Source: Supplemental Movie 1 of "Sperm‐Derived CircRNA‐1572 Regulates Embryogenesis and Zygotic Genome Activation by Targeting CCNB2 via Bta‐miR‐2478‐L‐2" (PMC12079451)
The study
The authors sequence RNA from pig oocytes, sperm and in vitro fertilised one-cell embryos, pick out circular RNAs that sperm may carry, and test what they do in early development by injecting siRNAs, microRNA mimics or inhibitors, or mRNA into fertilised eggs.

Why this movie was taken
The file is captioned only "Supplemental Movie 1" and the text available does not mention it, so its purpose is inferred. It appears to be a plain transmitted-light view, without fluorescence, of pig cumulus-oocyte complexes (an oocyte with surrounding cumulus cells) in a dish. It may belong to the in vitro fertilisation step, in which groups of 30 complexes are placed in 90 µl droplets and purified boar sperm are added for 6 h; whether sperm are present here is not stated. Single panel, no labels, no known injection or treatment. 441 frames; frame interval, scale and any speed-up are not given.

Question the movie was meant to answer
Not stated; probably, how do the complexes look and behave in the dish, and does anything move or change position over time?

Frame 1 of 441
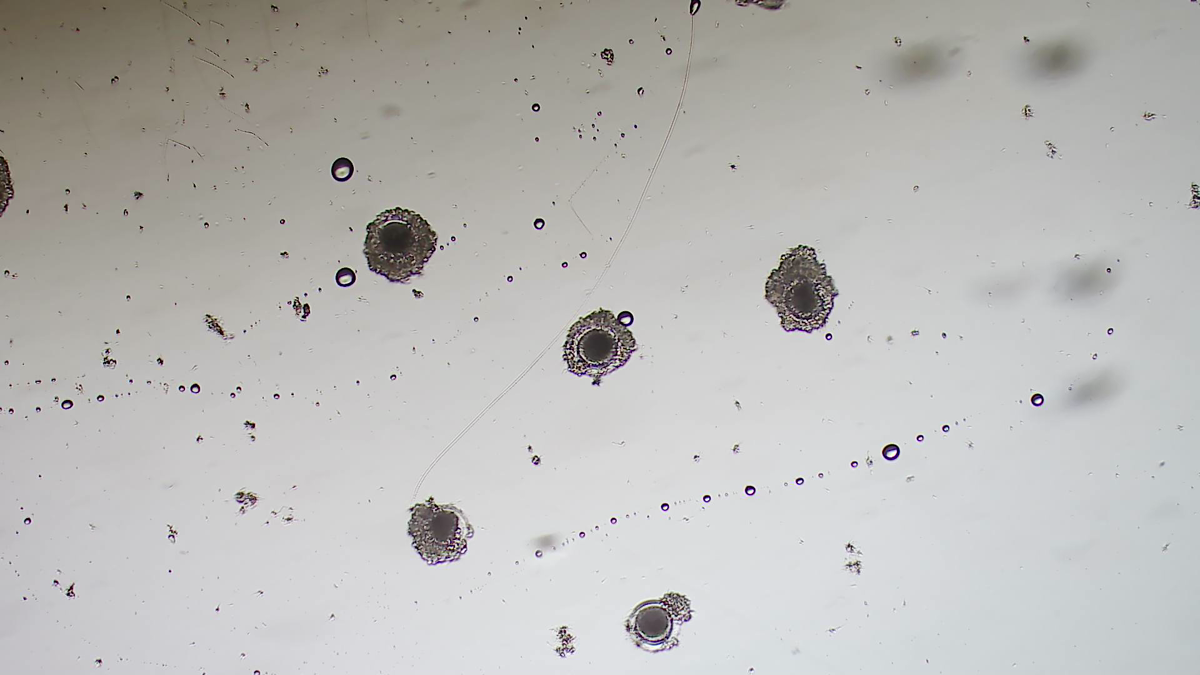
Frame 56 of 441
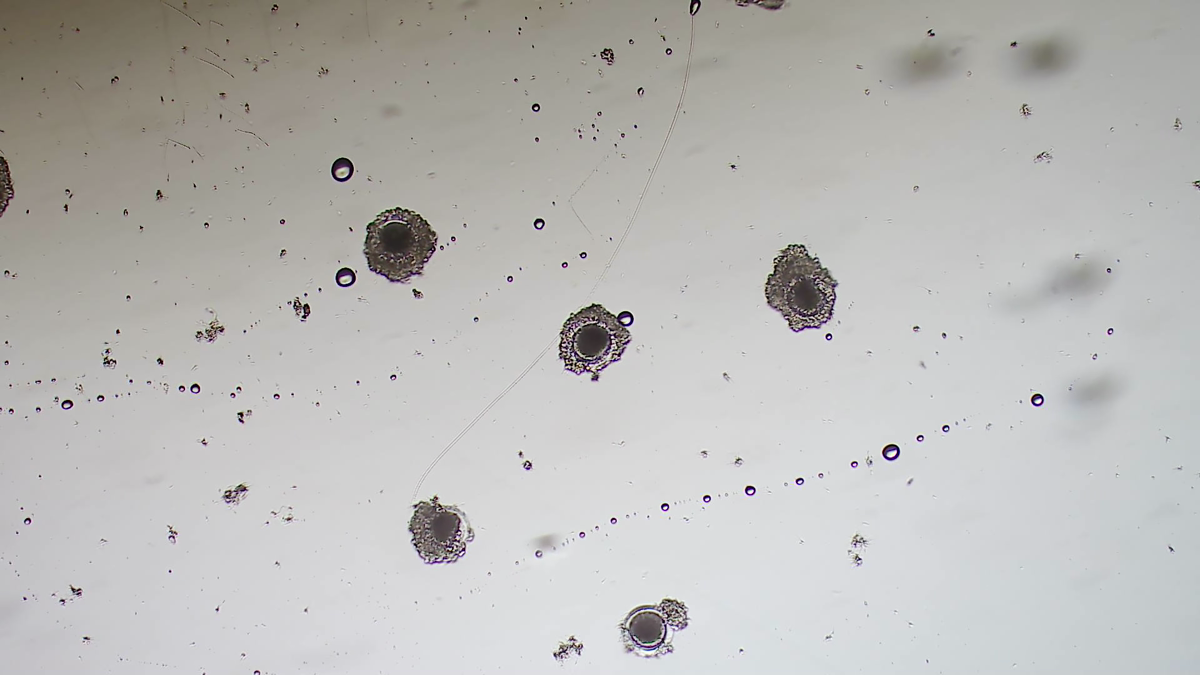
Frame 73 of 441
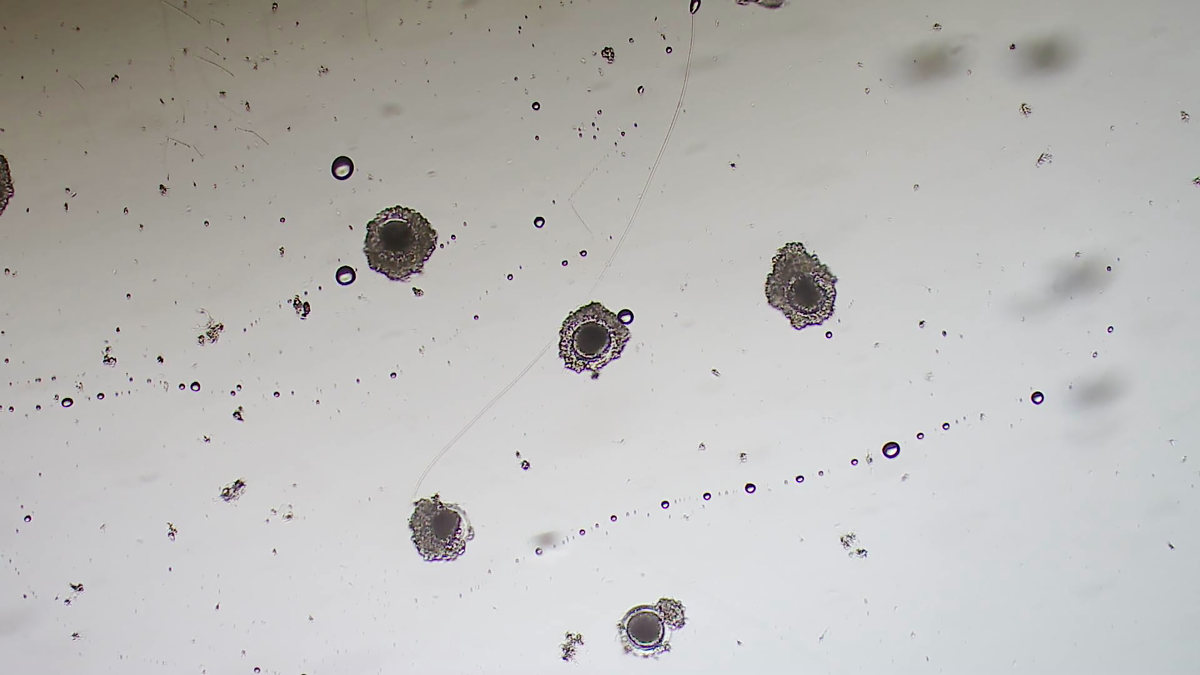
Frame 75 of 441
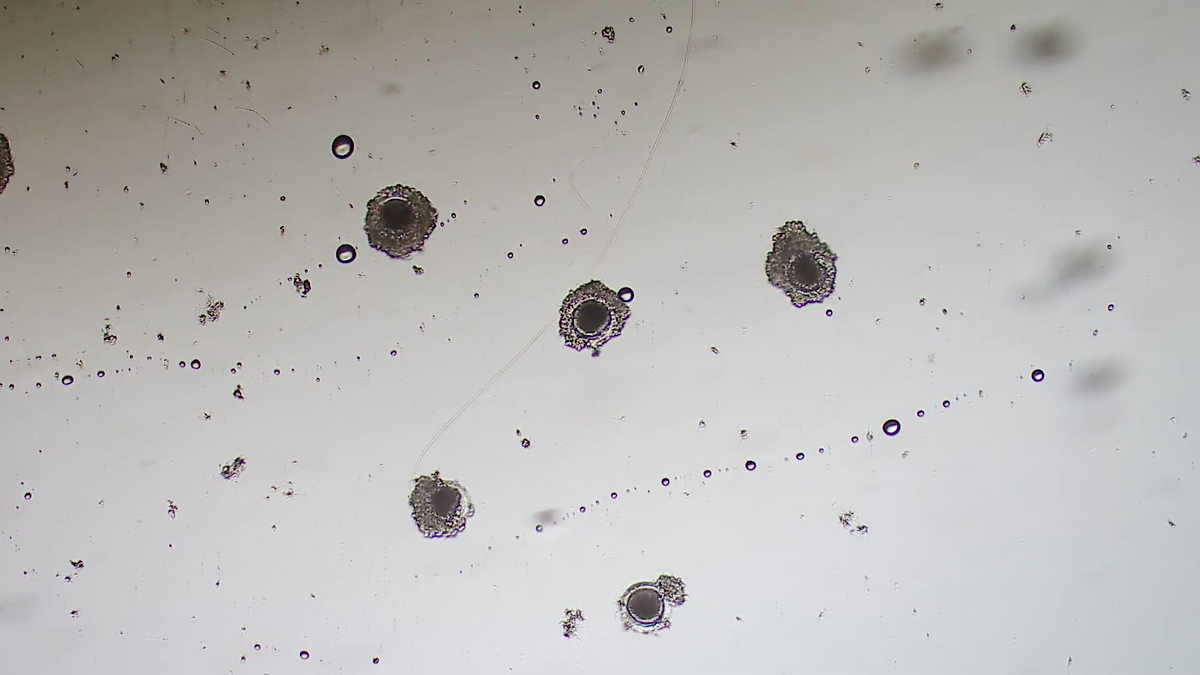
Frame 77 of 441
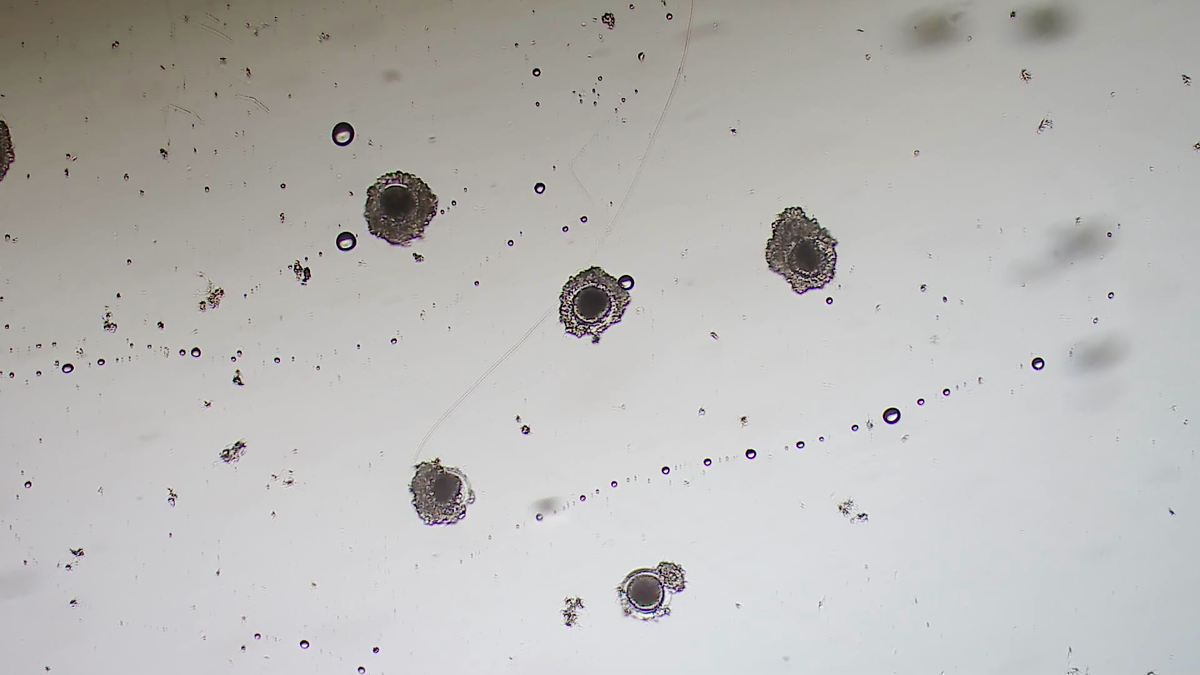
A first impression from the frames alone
A joined pair of small bodies travels slowly toward one complex, then slows and stays at its edge. The notes do not follow this pair. A spindle-like member and a rounder, later star-edged member keep their spacing and move toward the lower-left complex at a nearly even pace until about frame 327. The distance between the pair and the complex centre roughly halves over the movie. The inward motion then nearly stops, with the spindle member nearest the complex, and the pair slips a little clockwise along the edge. Its long axis also turns counterclockwise by roughly 50-60 degrees on the way. This differs from the bundle that skirted the central complex and left. It could be sperm-laden debris docking on cumulus or zona, trapping by flow from sperm on the complex, or swimming that meets a surface. The late clockwise slip is similar in size to the complex's own clockwise creep, so the pair may be attached by then. The frames do not establish guidance by the egg or binding.

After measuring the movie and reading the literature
Swimming sperm-laden clump arcs past a pig egg
Two joined specks that seem to carry sperm moved sideways along a curving path that brought them to the edge of a pig egg complex, where they slowed a little and kept sliding and turning; this single case does not show that they were drawn to it or stuck to it.

First, what cannot be tested: there is no second movie, stain, wash, bead control, depth, scale or frame interval. Sperm as the motor, guidance and binding are therefore inferences.

The observation is real for this one pair. After registration on fixed droplets, both members are found in all 441 frames, 13.1 +/- 0.2 px apart. They look like small dark bodies with hair-like tails, probably cumulus cells or debris carrying sperm. Their distance to the lower-left complex falls from about 122 px to 51 and 38 px.

The ending needs correcting. Inward motion fades, but speed drops only from about 0.19 to 0.13 px/frame and the spindle hardly slows. The motion turns tangential.

The best account is a body moving in a direction fixed to itself. In 12 non-overlapping windows velocity lies 91 +/- 4 degrees from the long axis while the axis turns. With equal parameters this fits better than drift (0.91 v 2.26 px), and when fitted only to frame 270 it predicts the rest to 1.7 px, against 7.2 for drift and 3.8-7.3 for smooth curves that ignore the axis. In 7 of 8 other elongated clumps it also beat drift and a reversed-turn control, though spinning on a spot gives the same result and the one travelling clump gains little.

Against it: cubic and parabolic paths fit as well or better in-sample, the cubic wins when fitted to frame 330, and a drift term I had thought matched the specks proved unstable. A curved local flow is not fully excluded.

Guidance is not needed but is not ruled out early: in 7 of 17 overlapping windows the heading was within 4 degrees of the centre. It then passed it by 61 degrees uncorrected, and only 1 of 10 net-moving bodies ended at a complex. Rigid docking is contradicted: complex and pair turn in opposite senses, about different pivots. The matching late slip holds only for the midpoint. A loose tail contact remains possible, as the outlines merge from about frame 400.

The pair's turning rises several-fold near the complex, before visible contact. One pair cannot say why. The complex's late speed-up proves no coupling.

The paper passages, supplement and Figures 1, 2, 5 and 6 do not discuss this. Circling, tethered and paired sperm are known, as are sperm-turned eggs and asymmetric swimmers. This is a small new instance of known mechanics.

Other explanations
(1) Passive drift alone: about 8%. Of 45 slow specks, 32 move left and up and only 3 left and down, as the pair does; steady drift fits and predicts worse. But specks may lie at other depths, the usable ones near the pair are few, and a curved local flow that also turns the pair is not excluded (about 12%).
(2) Guidance to the egg: about 7%. FOR: in 7 of 17 overlapping windows, all between frames 21 and 228, the heading is within 4 deg of the centre. AGAINST: the error then grows to 61 deg without correction, the aiming model is the worst, and 1 of 10 net movers arrives. No test with dead complexes or beads exists.
(3) Docked and co-rotating: rigid attachment contradicted (about 5%). The complex turns clockwise, the pair counterclockwise, about a pivot near (110,79) on the star's far side, not the complex centre (51,99). A loose tail tether in the last ~40 frames stays possible (about 25%); no wash or stain test exists.
(4) Trapping or slowing by flow from sperm on the complex: not excluded for the late phase (about 25%).
(5) The pair drives the complex: weak. Complex rate rises from -5 to -15 deg/100 frames as outlines meet, but was -11 to -13 with the pair far away; neighbours range from about 0 (upper-left, central) to +16 to +28 (right) and +2 to -31 (bottom).
(6) Stage shift or focus artefact: rejected for the motion; the star's changed look between frames 162 and 217 goes with a sharpening of the whole view.

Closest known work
Nearest, opened (keyword passages): PMC4354980, mouse sperm that do not roll swim in circles, tethered sperm spin, duos and trios swim together. Same: attachment and asymmetry set the path; differs: mouse, no cargo, no complex. Also opened: PMC8479359 (self-propelled L-shaped particles circle, simulated; same mechanics); PMC5335560 (bound sperm rotate cumulus-free mouse eggs, mostly counterclockwise; no travelling clump); PMC9591104 (bull sperm bundles, strong bundling noted in fresh boar semen; no debris or complex); PMC7231336 (review of sperm pushing engineered loads). Not opened, search output only: PMC11911929 (boar sperm agglutination), PMC7192438 (bovine complex attracts sperm), PMC9338266 (chicken motile bundles). Left as new: one measured track of a naturally sperm-laden clump passing a pig cumulus-oocyte complex with velocity locked to its axis; not found in searches 16-21, 30, 31.

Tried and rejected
Third and fourth droplet templates lost their targets and were dropped. Hand-typed centres for four complexes were about 60-70 px off: neighbour distances in a check, rotation controls in a check, the crops in a check and the exclusion zones in a check are void or misplaced; redone in a check with segmented centres (crops not redone, so a suspected second approacher is unconfirmed). The fitted-drift match from a check was withdrawn after a check. My first draft said most other net movers left or stayed far; the count is 5 nearer, 4 farther. A constant-turn path fitted to frames 109-270 misses frame 441 by about 8 px. Controls that worked: -5 deg synthetic rotation recovered; visible turning of the right complex detected. Cannot be run: sperm stain, wash, beads or fixed complexes, depth, real time and scale.

